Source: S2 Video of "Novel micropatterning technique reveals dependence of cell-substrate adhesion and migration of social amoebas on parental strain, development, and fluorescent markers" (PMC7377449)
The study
The authors coat coverglass with a thin polyethylene glycol (PEG) gel, either uniformly or as stripes alternating with glass, and test how Dictyostelium discoideum cells of different axenic strains, developmental states and fluorescent marker lines adhere and migrate on it.

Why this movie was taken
It is part of the tests on uniform PEG gel (about 4 µm thick, bonded to glass). The cells are wild-type AX4, developed by shaking in buffer with 50 nM cAMP pulses every 6 min for 5 h, then plated and allowed to settle for 10 min. A micropipette leaking the chemoattractant cAMP supplies a gradient; its tip enters from the left. The cells carry no fluorescent marker; the image is greyscale transmitted light (exact mode not stated). Single panel. The printed clock runs from 0 to about 12 min 7 s over 146 frames, about 5 s apart on average. The scale bar is probably 50 µm, as in the matching figure; it is not labelled in the frames.

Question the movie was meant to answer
How do developed AX4 cells behave on a PEG-gel surface when exposed to a cAMP gradient?

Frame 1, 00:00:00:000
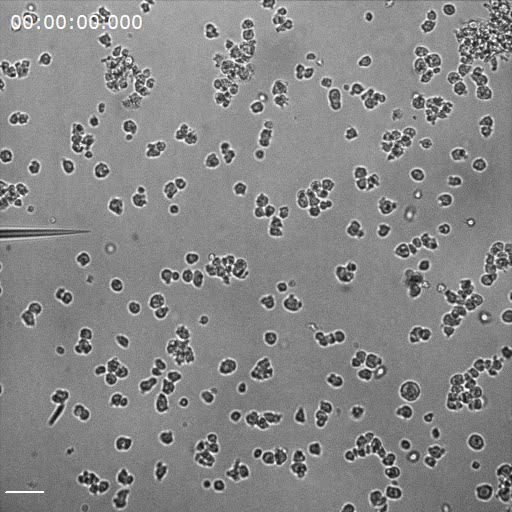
These are starved Dictyostelium amoebae, partway from solitary life to aggregation. After 5 h of cAMP pulses, AX4 cells are known to carry abundant cAMP receptors (cAR1) and cell-cell adhesion proteins. Normally, a gradient excites receptors and G proteins more strongly on one side of the cell. Ras and PI3K signalling then drives actin assembly into a leading pseudopod there, while myosin II contracts the rear. Turning that activity into crawling usually also needs some grip on the substrate. Dictyostelium makes no integrin focal adhesions; its surface glycoproteins probably hold by non-specific attraction [PMC3432024]. Development itself loosens that grip at least tenfold in the first 6 h on glass, after which the Sib adhesion protein SibA is no longer essential [PMC4172474]. The hydrated PEG gel should weaken it further, so the leaking micropipette asks whether cells that can sense cAMP can still travel toward it.

At the start, most cells are round or only slightly irregular, with little spread lamella, and few have the long, polarised shape typical of aggregation-competent cells on glass. Several bear short knobs or ruffled edges, so their cortex is probably active. Many sit in pairs, chains and clumps, which suggests they hold each other better than the gel, though clumps may have formed during shaking. Cells nearest the tip show no shared orientation or accumulation yet. Roundness fits poor adhesion but could also reflect incomplete settling or polarisation; one frame cannot show motility.

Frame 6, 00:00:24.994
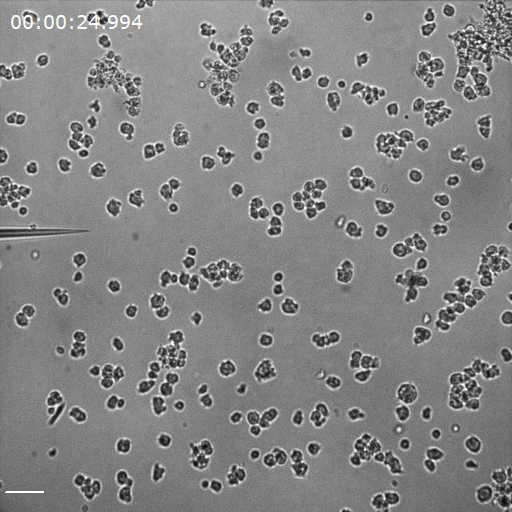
The amoebae are remodelling their surfaces but not yet crawling up the gradient. Within 25 s, several cells near the tip change outline, sprouting or withdrawing blunt knobs, and a loose group up-field of the tip rounds into a compact clump. This supports active, probably actin-driven cortices, although rolling of weakly held cells could also change their profiles.

Most cells shift a few micrometres in the same general direction. Many in front of the tip therefore get closer to it, but cells already beyond it move the same way by as much rather than turning back, while the pipette stays put. Out-of-focus bodies above the gel, probably unsettled cells, stream broadly the same way at several micrometres per second, so the medium itself is flowing. The larger clumps travel farthest, as expected if they stand taller in that flow. Flow over a poorly gripping surface explains this better than chemotaxis.

Some of the floating bodies come into focus, and one slows to a near stop beside a cell as it does so, so cells are still sinking onto the gel. Incomplete settling thus remains a partial explanation for the roundness, alongside weak adhesion.

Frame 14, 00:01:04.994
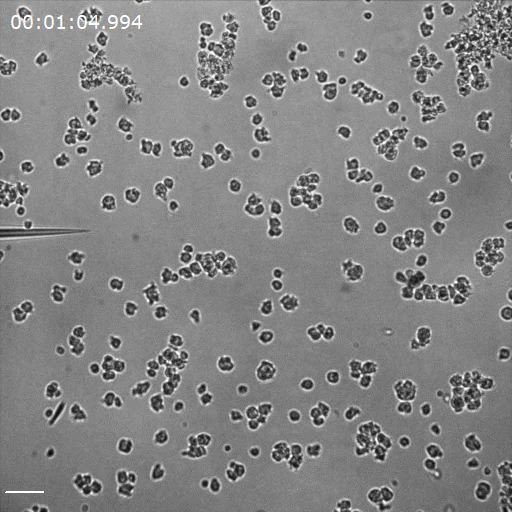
The amoebae are joining one another faster than they are responding to the pipette. In the far half of the field, a chain of about ten cells stays diagonal until about 50 s. By 60 s its free end has swung roughly 30 µm and met a neighbouring clump. That is several micrometres per second, far above usual Dictyostelium crawling speeds (about 10-20 µm/min), so the cells were probably carried by flow or pulled by released tension. The chain moves without breaking up, so its cell-cell contacts outlast its hold on the gel.

Nearby, a blurred cell sinks beside another and stays attached, and other cells come into focus. Settling therefore continues, and clumps grow on the gel as well as any that formed during shaking.

Single cells keep changing blunt knobs, but form no sustained front toward the tip. Slow shared drift persists, including beyond the tip. Cortical activity without directed travel fits poor traction, though cAMP sensing itself remains untested here.

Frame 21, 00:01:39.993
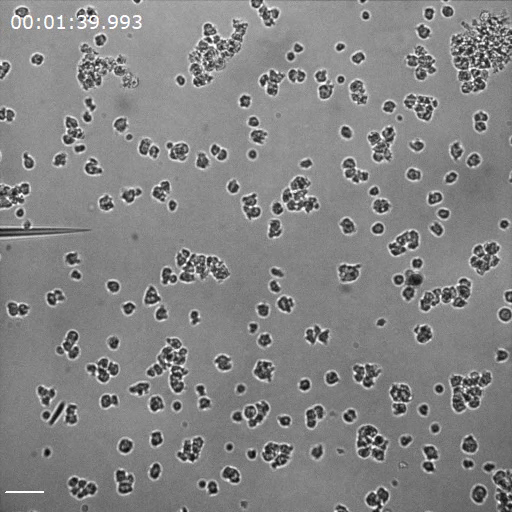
The amoebae keep rearranging within their clumps while still failing to travel up the cAMP gradient. A slanted row of cells in the far upper field folds into a compact upright group within about 35 s, and the largest aggregate draws in its ragged edge. Mutual adhesion plus cortical contraction could do this, though flow tugging on loosely anchored groups may help.

Contacts are not permanent: the chain that swung into its neighbour has a gap by the end, so my earlier reading of contacts outlasting grip was too strong for that junction.

Another cell sinks into focus beside a central clump, showing that settling continues. Single cells exchange spikes, knobs and angular corners without keeping one front. Many shift about 4-6 µm, a plausible crawling speed, but those beyond the tip move away from it, so passive drift remains likelier. A few cells hold position, suggesting that grip on the gel is uneven.

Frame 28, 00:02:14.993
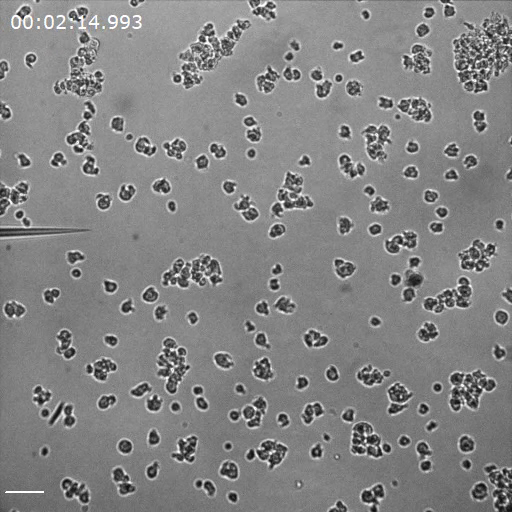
The amoebae are still pulling into tighter groups rather than migrating, and cell-cell adhesion is probably winning over their weak hold on the gel. Below the tip, a side pair merges into its neighbouring clump. A lone cell joins the lower end of the long clump in the upper field, and several loose lobed groups draw in. Cortical contraction could pull neighbours together once they touch.

The upper clump nearest the pipette pivots: its blurred arm swings from sideways to upright within about 25 s, ending beside another cell. An out-of-focus arm probably has little contact with the gel, so flow or rolling explains this better than crawling. A chain in the far field swings toward neighbouring cells and back, again without lasting grip.

Most cells slip another 3-6 µm in the same direction, including beyond the tip, while the pipette stays still. One group near the chain moves against the drift, so rolling or local traction may contribute. No cell visibly forms a lasting front toward cAMP.

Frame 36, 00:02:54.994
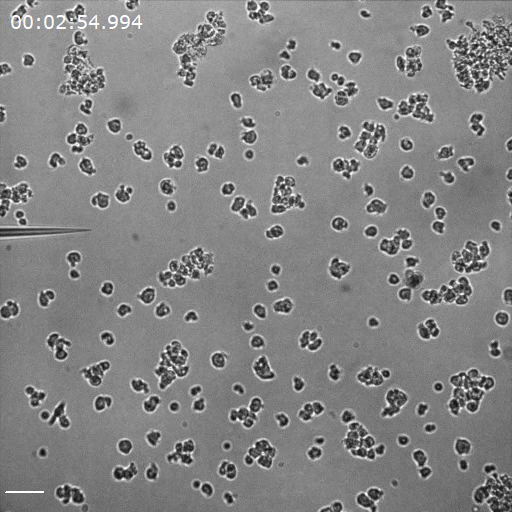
The amoebae are still active but not directed, and their clumps now tip and open as well as tighten. The long upper clump turns toward upright, from roughly 50° to 30° off it, over about the last 25-30 s. Its far end moves about 33 µm, too fast for ordinary crawling, and part of it blurs. It is probably a loosely anchored pile turned by flow or by uneven contraction between cells. The clump below the tip tilts too.

Farther off, a compact ball loosens into separate lobed cells, probably as stacked cells roll down onto the gel. My earlier emphasis on steady tightening was therefore too strong, although the triangular central clump does draw in its corner.

Lobed cells and groups slip another 4-7 µm in the shared direction, including those already beyond the tip, while several small round cells barely move. Those may grip better, or simply offer less drag. Cells nearest the tip change outline without extending a lasting front toward it, so cortical activity still yields no visible chemotaxis.

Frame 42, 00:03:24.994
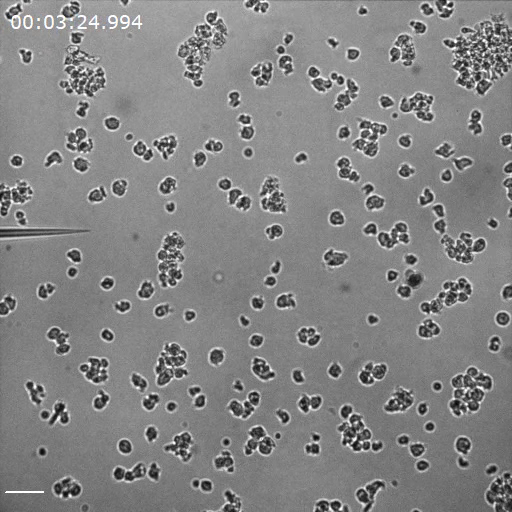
The clump just below the tip shows cells holding together while their shared grip on the gel gives way. It swings from diagonal to nearly upright, mostly within the first 20-25 s. Its near end barely moves while its far end sweeps roughly 50 µm, far too fast for crawling. The sweep runs with the general drift, so flow around a loosely anchored pile, perhaps helped by uneven contraction, explains it better than collective chemotaxis, even though that end finishes closer to the tip.

The drift itself has turned. It had run mostly along the pipette's axis, so cells in front of the tip were carried nearer, but now most cells slip a few micrometres across that axis on both sides of the tip. The pipette has not moved, so the cells' shared direction is not set by the cAMP source.

The triangular central clump closes into a narrower upright mass whose upper part blurs, so some of its tightening is probably cells rolling onto one another rather than contraction alone. A single cell between the clumps briefly stretches into a teardrop, then shortens without advancing as a polarised cell would, so protrusive activity still produces no visible net movement up the gradient.

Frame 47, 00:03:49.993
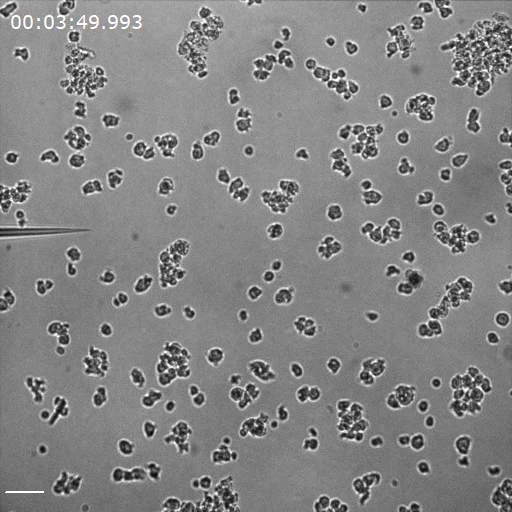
The amoebae are again exchanging neighbours within loosely stacked clumps, with no sign of travelling up the cAMP gradient. The central clump that had narrowed now opens: its blurred top leans over by roughly 20 µm within about 10-15 s, then resolves into distinct cells beside a broadened base. The clump below the tip also bends at its top. Both lean away from the pipette, across the general drift rather than with it. A floating body above the gel streams past in the drift's direction at about 20 µm/s, so flow is real here, but it does not by itself explain these leans. Gravity settling unstable piles, or uneven cortical contraction, probably contributes.

Cell-cell adhesion still captures neighbours. In the upper field a small group pivots and bridges to a nearby row, while another clump's edge reaches a lone cell, and both contacts last to the end of the interval. A large aggregate also slides into view at the lower edge.

Single cells swap knobs and corners, while some small round ones stay put. Cells beyond the tip are carried toward the pipette on one side of its shaft and away from it on the other, so chemotactic travel remains undetected.

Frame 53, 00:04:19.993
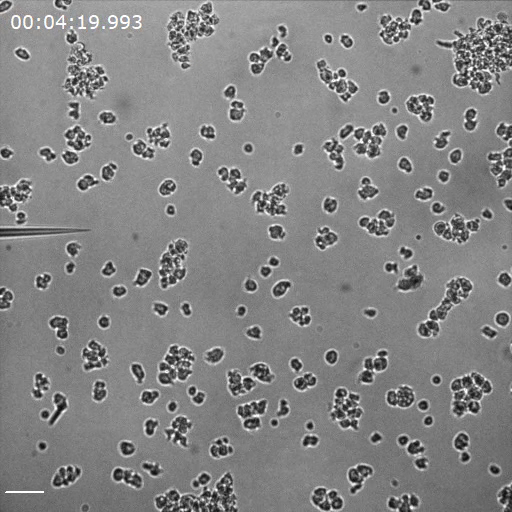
The amoebae can still polarise briefly on the gel, but this shape change gives no independent travel. One cell, or a tightly joined pair, in mid-field stretches within about 15 s from a round body to an oval roughly 25 µm long, then partly shortens. Its narrower end points away from the pipette, and it shifts only as far as its lobed neighbours, so actin is probably reshaping the cell without effective traction. A thin process also projects from the largest aggregate; it could be an extending edge cell or one left stretched as the mass shifts.

Many lobed cells and clumps slip about 5-13 µm together, at crawling-like speeds but across rather than straight up the gradient. Cells beyond the tip go the same way, so those on one side of the shaft come nearer the source without having turned toward it. Several small round cells barely move, which again suggests passive drift.

Contacts keep turning over. A cell flattens along the edge of a dark mass that stays fixed to the gel, possibly dead cells or debris, and another emerges beside it, while a row near the lower edge loses its end cells. Two groups nearby draw into contact, but nothing gathers at the tip.

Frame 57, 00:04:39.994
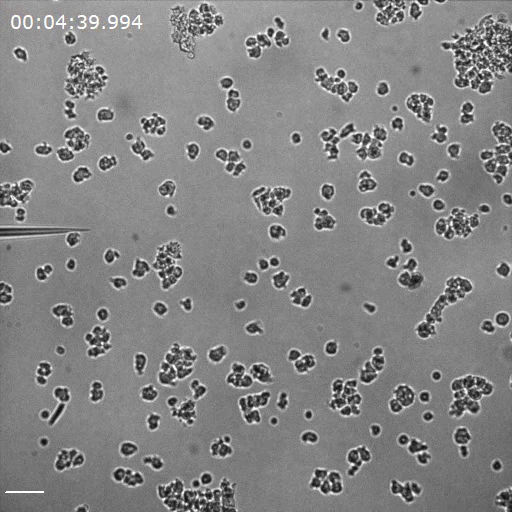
The amoebae are being carried more than they are crawling, and the drift across the gel has quickened. Several small clumps slide about 20-24 µm in 20 s, roughly 60-70 µm/min, well above usual Dictyostelium speeds, and without elongating along their path. The cell just below the tip gets about 13 µm closer to it, but cells already beyond the tip move the same way, so this is not evidence of chemotaxis. Some small round cells and large clumps hardly move, so grip or drag still differs between cells.

The clump below the tip and one near the upper edge each go blurred and grainy on one side while the rest stays sharp, probably because cells there are lifting off the gel while neighbours hold them. The upper-left clump draws its arm into a rounder mass.

The stretched mid-field cell or pair shortens into an angular body, and the largest aggregate's thin process shortens by about a third but still projects, so neither extension became a leading front that carried cells away.

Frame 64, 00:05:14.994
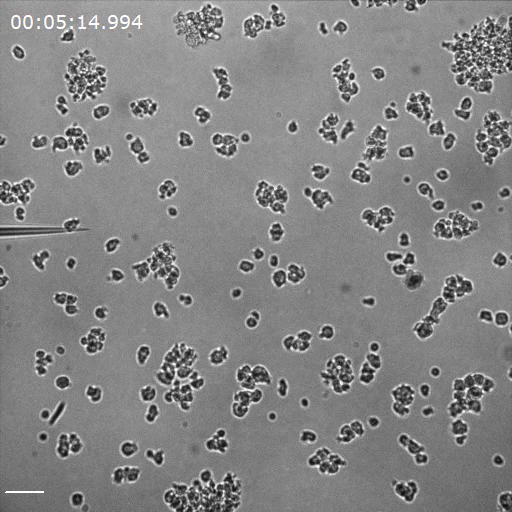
The drift is now bringing amoebae together, and cell-cell adhesion keeps many of them joined. In the central field a small clump slides about 30 µm in 35 s and meets a single cell that has hardly moved. Two neighbouring pairs of clumps below also bridge by about 25 s and stay in contact. Mobile groups lodging against better-held neighbours explain this more simply than aggregation toward cAMP.

The cell below the pipette travels about 20 µm across the shaft, roughly 20 µm behind the tip, and is already emerging on the far side. Lobed cells beyond the tip move the same way, and it shows no elongated front, so I would not count its arrival as chemotaxis.

Joining remains reversible: a row in the upper field loses contact with its stretched cell, and the group above it swings upright. The upper clump's grainy arm folds back into the mass, supporting loose hold on the gel with intact cell-cell contacts. Beside one central cell a blurred partner comes into focus, either settling late or rolling off it.

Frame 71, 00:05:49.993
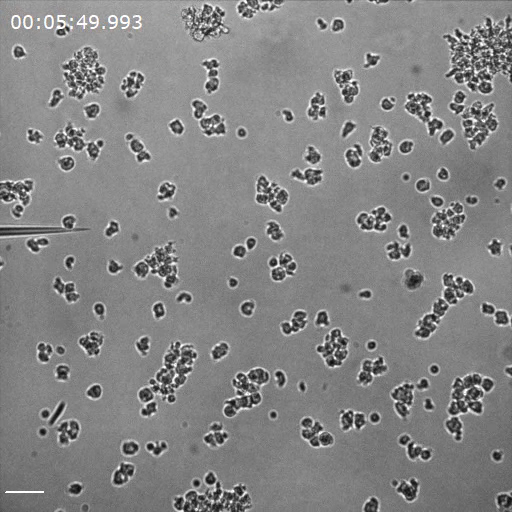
The amoebae at the rim of the largest aggregate are now polarising more clearly than any free cell, probably because neighbours give them the grip that the gel does not. Within 35 s its compact, knobbly margin becomes fringed with tapered cells. They point upward as well as toward the pipette, so this looks like outward protrusion rather than chemotaxis. Cells splaying as the mass flattens could look similar.

Elsewhere, drift still does most of the moving and cell-cell adhesion the capturing. Several mid-field and upper clumps slide about 25-35 µm, while some small round cells and the fixed dark mass hardly move. One moving clump lodges against such a small round cell and two others join neighbours, yet another leaves a teardrop-shaped cell behind.

The cell that crossed the pipette comes to rest against the far side of its shaft, perhaps caught on the glass. Another is carried about 20 µm across the gradient to a point some 30 µm in front of the tip, without turning toward it. Below, the long clump folds in its side arm, and two touching cells overlap into one rounded body, probably stacking rather than fusing.

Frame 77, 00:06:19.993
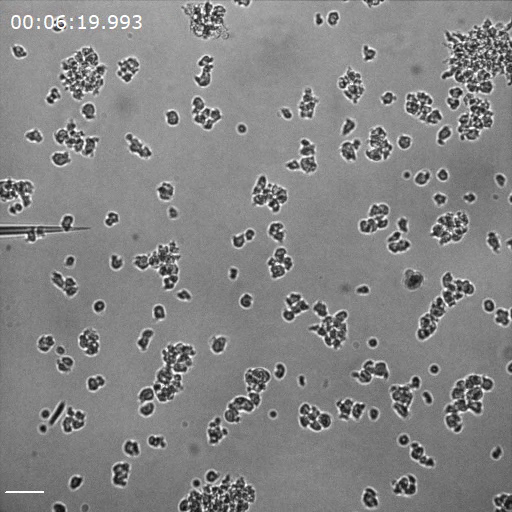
The amoebae are packing into rounder lobes inside their clumps while still making no progress toward cAMP. Over about 20 s, the bent clump in the lower centre gathers its upper cells into a tight ball joined to its lower cells by a narrow neck, and the long clump beside it also develops a waist. Cell-cell adhesion and cortical tension could produce this rounding, though cells rolling onto one another would also blur their borders.

A neighbouring clump extends a tapered process roughly toward the pipette and keeps it to the end, while a nearby single cell comes into contact with its top. The clump does not follow the process, and the largest aggregate keeps its tapered fringe without sending cells outward, so protrusion still yields no visible travel.

The shared drift slows, with many cells shifting only about 5-15 µm. It carries one cell another 13 µm straight past the tip, about 30 µm in front of it, where the gradient should be steep, yet that cell does not turn in. It also brings a pair against the pipette shaft, well behind the tip, which fits transport across the gradient better than homing to its source.

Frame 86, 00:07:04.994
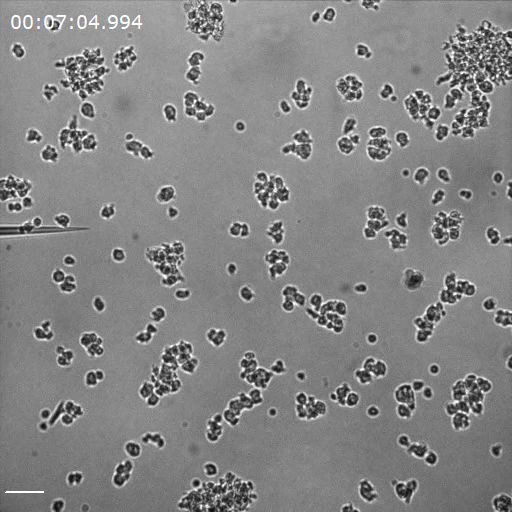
The amoebae now undo much of the packing described in my last note, so those round lobes were probably unstable stacks rather than tightly compacted tissue. In the lower centre, the ball holds until about 6 min 35 s, then opens over roughly 25 s into distinct cells that spread sideways and bridge to the neighbouring cell. Nearby, an apparently single rounded cell resolves into a three-lobed body, probably a small stack coming apart, although lobing of one cell is possible.

Some clump-edge cells polarise: the large upper-left clump grows a tapered arm and the group below it a spike. They point in different directions, so local protrusion on better-gripping neighbours explains them better than a shared response to cAMP.

The drift is weak, with half the cells and groups moving less than about 4 µm and only the most mobile reaching 10-15 µm. The cell resting on the far side of the pipette shaft comes free of the glass and shifts back from the tip, so it was neither firmly caught nor homing to the source.

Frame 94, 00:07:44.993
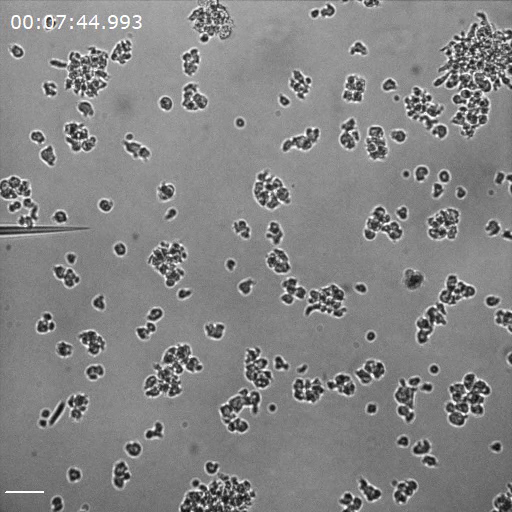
The amoebae at clump edges are polarising further, but still without a shared direction or any departure toward cAMP. At the rim of the largest aggregate, tapered cells lengthen upward and diagonally down toward the pipette side, and the upper-left clump keeps its slender arm. The group below it has withdrawn its spike. In mid-field, a slender edge cell roughly 25 µm long first points back toward the pipette, then swings down and curves while still attached. That persistence makes a polarised actin cortex likelier than passive splaying, with neighbours probably supplying the anchorage.

Cell-cell contacts keep turning over. The bridge left when the lower-central ball opened breaks within about 15-25 s, and its clump becomes a narrower upright column. The chain below bends, its lower group swinging about 30 µm over the last 30 s, too fast for ordinary crawling.

Most single cells barely drift, and the more mobile go about 5-10 µm, mainly across the gradient. The pair on the pipette shaft moves off it to join a neighbouring clump, and the single cell stays free just beside the glass, so nothing accumulates at the tip.

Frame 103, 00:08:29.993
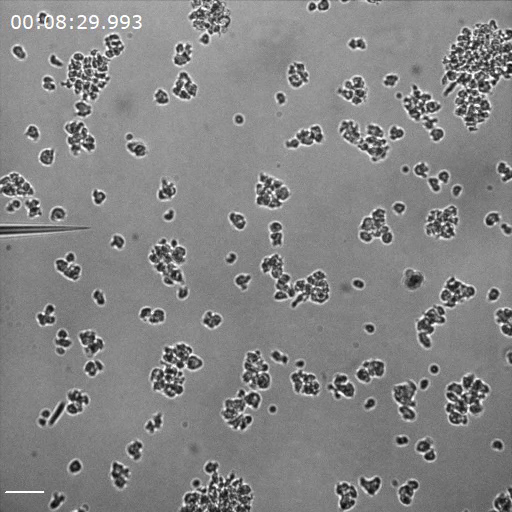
The amoebae at the rim of the largest aggregate lose most of their polarised shape, so last note's polarisation was transient rather than a step toward dispersal. The tapered fringe shortens, largely between about 8:00 and 8:10, into a smoother margin with one obvious process left. Actin fronts retracting under cortical tension could do this, as could splayed cells being pulled or rolled back. Meanwhile the aggregate at the lower edge gains upward-pointing tapered cells, so its neighbours do not share one timing or a direction toward cAMP.

The upper-left clump's slender arm separates as a short teardrop cell that gains little distance.

Cell-cell adhesion bridges more groups. In mid-field, three clumps link into a chain as the clump bearing the slender cell turns and meets its neighbour by about 8:15; two upper clumps also join. Single cells still drift up to about 10-15 µm across the gradient, including past the pipette's level, and none accumulate at the tip.

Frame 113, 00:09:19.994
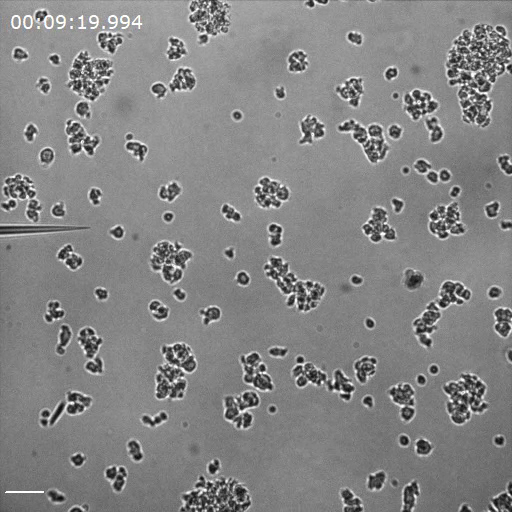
The amoebae at aggregate margins have mostly withdrawn their protrusions, so edge polarity on the gel again proves short-lived. The largest aggregate loses its last obvious process between about 8:54 and 9:04 and becomes a smooth, rounded mass. The lower-edge aggregate's upward-pointing cells also shorten, and the teardrop cell shed by the upper-left clump rounds up without travelling. Retracting actin fronts and cortical tension could explain all three, though cells rolling back into the mass would look similar at the aggregate rims.

Cell-cell adhesion holds the mid-field chain together. Its slender cell swings alongside the bridge by about 8:54, then is no longer distinct by 9:20 as the chain narrows into one diagonal row; it may have shortened or tucked in among neighbours. The clump to the lower right of the tip draws in its lower end but leaves a cell behind, so some contacts still fail.

The cell nearest the tip moves about 12 µm, mainly across the gradient with the drift, and nothing gathers at the tip.

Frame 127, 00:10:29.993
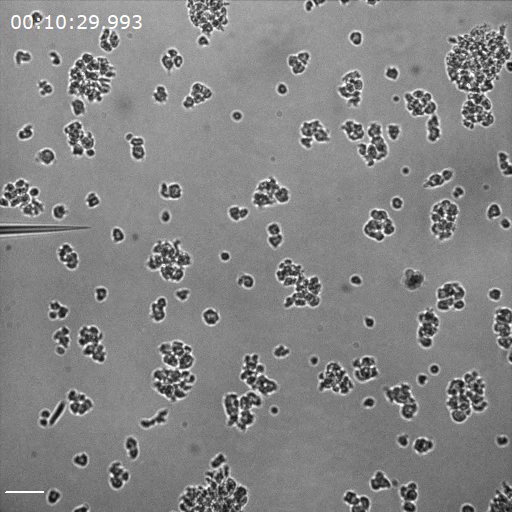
The amoebae are now reshaping their groups mainly through contacts with each other, while the drift has nearly stalled: many single cells shift only a few micrometres in 70 s. In the lower mid-field, two bridged clumps draw into one rounder mass by about 10:20. With so little drift, cell-cell adhesion and cortical contraction probably contribute, though stacking is possible. A small round cell beside them moves about 18 µm in the same direction, away from the pipette, perhaps tugged along or crawling.

Adhesion fails elsewhere: the bent chain farther from the tip thins to a point contact and breaks in two between about 9:55 and 10:10.

The mid-field chain again bears a slender cell, which lengthens by 9:45 and later shortens; if it is the earlier one, it had only tucked in. Small spikes return to the largest aggregate, whose tail gains a narrow waist, and tapered cells to the lower-edge one. Edge polarity therefore recurs, but the cell nearest the tip makes no approach and none gather there.

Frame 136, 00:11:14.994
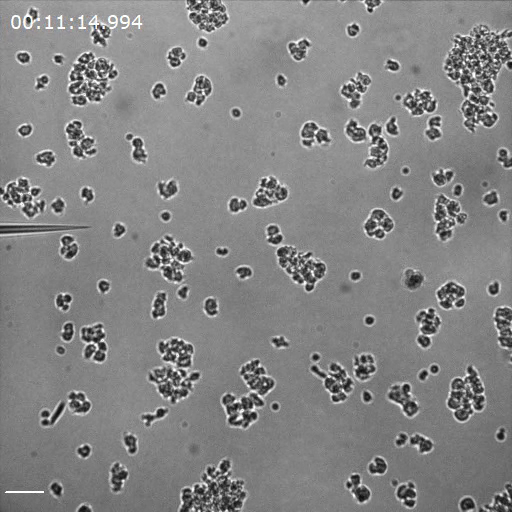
The amoebae show both sides of their behaviour on the gel: mutual adhesion tightens groups, while edge cells polarise without moving the group. The two halves of the mid-field chain close their notch and become one compact wedge, mostly between about 10:45 and 11:10. The slender cell beside the notch stays distinct until about 10:50, then disappears into the mass. Spreading cell-cell contacts and cortical contraction could drive this, though rolling would look similar. The largest aggregate's waist also fills in, so that narrowing was not a step toward shedding its tail.

In the lower field, one clump extends a tapered cell roughly 25 µm long from about 11:00, ending beside a small round cell. It points roughly toward the pipette, but the clump does not follow, so this is weak evidence for cAMP guidance.

Contacts still loosen elsewhere: a far-field oval clump opens into lobes. The drift partly resumes, carrying many single cells about 6-14 µm across the gradient, and the cell nearest the tip slides sideways without closing in.

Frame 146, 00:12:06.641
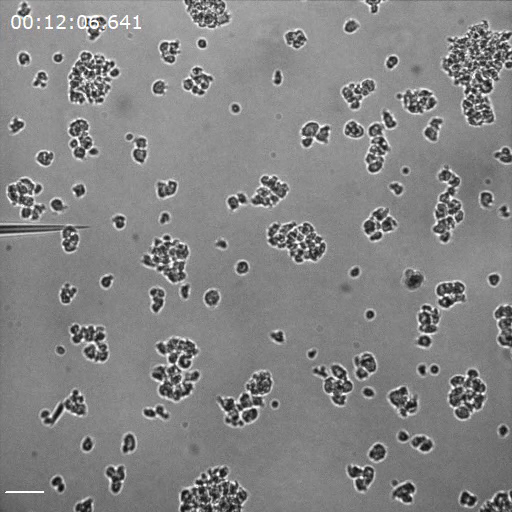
The amoebae end the movie still joining each other rather than gathering at the cAMP source. The compact mid-field wedge takes in a neighbouring pair by about 11:40, then draws up into a rounder mass, and loose cells in the far field link to a chain. A group beside the pipette keeps hold of its neighbouring clump. Drift probably brings such partners together, and cell-cell adhesion, perhaps with cortical contraction, then holds them.

The tapered cell in the lower field forks by about 11:25 and then shortens to lobed knobs. A splitting actin front or a second cell sliding alongside could explain the fork, but the failure to persist further weakens the case for guidance. The clump beside it rounds its upper lobe into a grainy, probably lifted ball.

The cell nearest the tip shifts about 11 µm across the gradient, and a small clump slides onto the shaft with the same drift. Over 12 min these cells remain protrusive, but they show no convincing chemotaxis on PEG; weak traction is likely, though sensing was not measured.

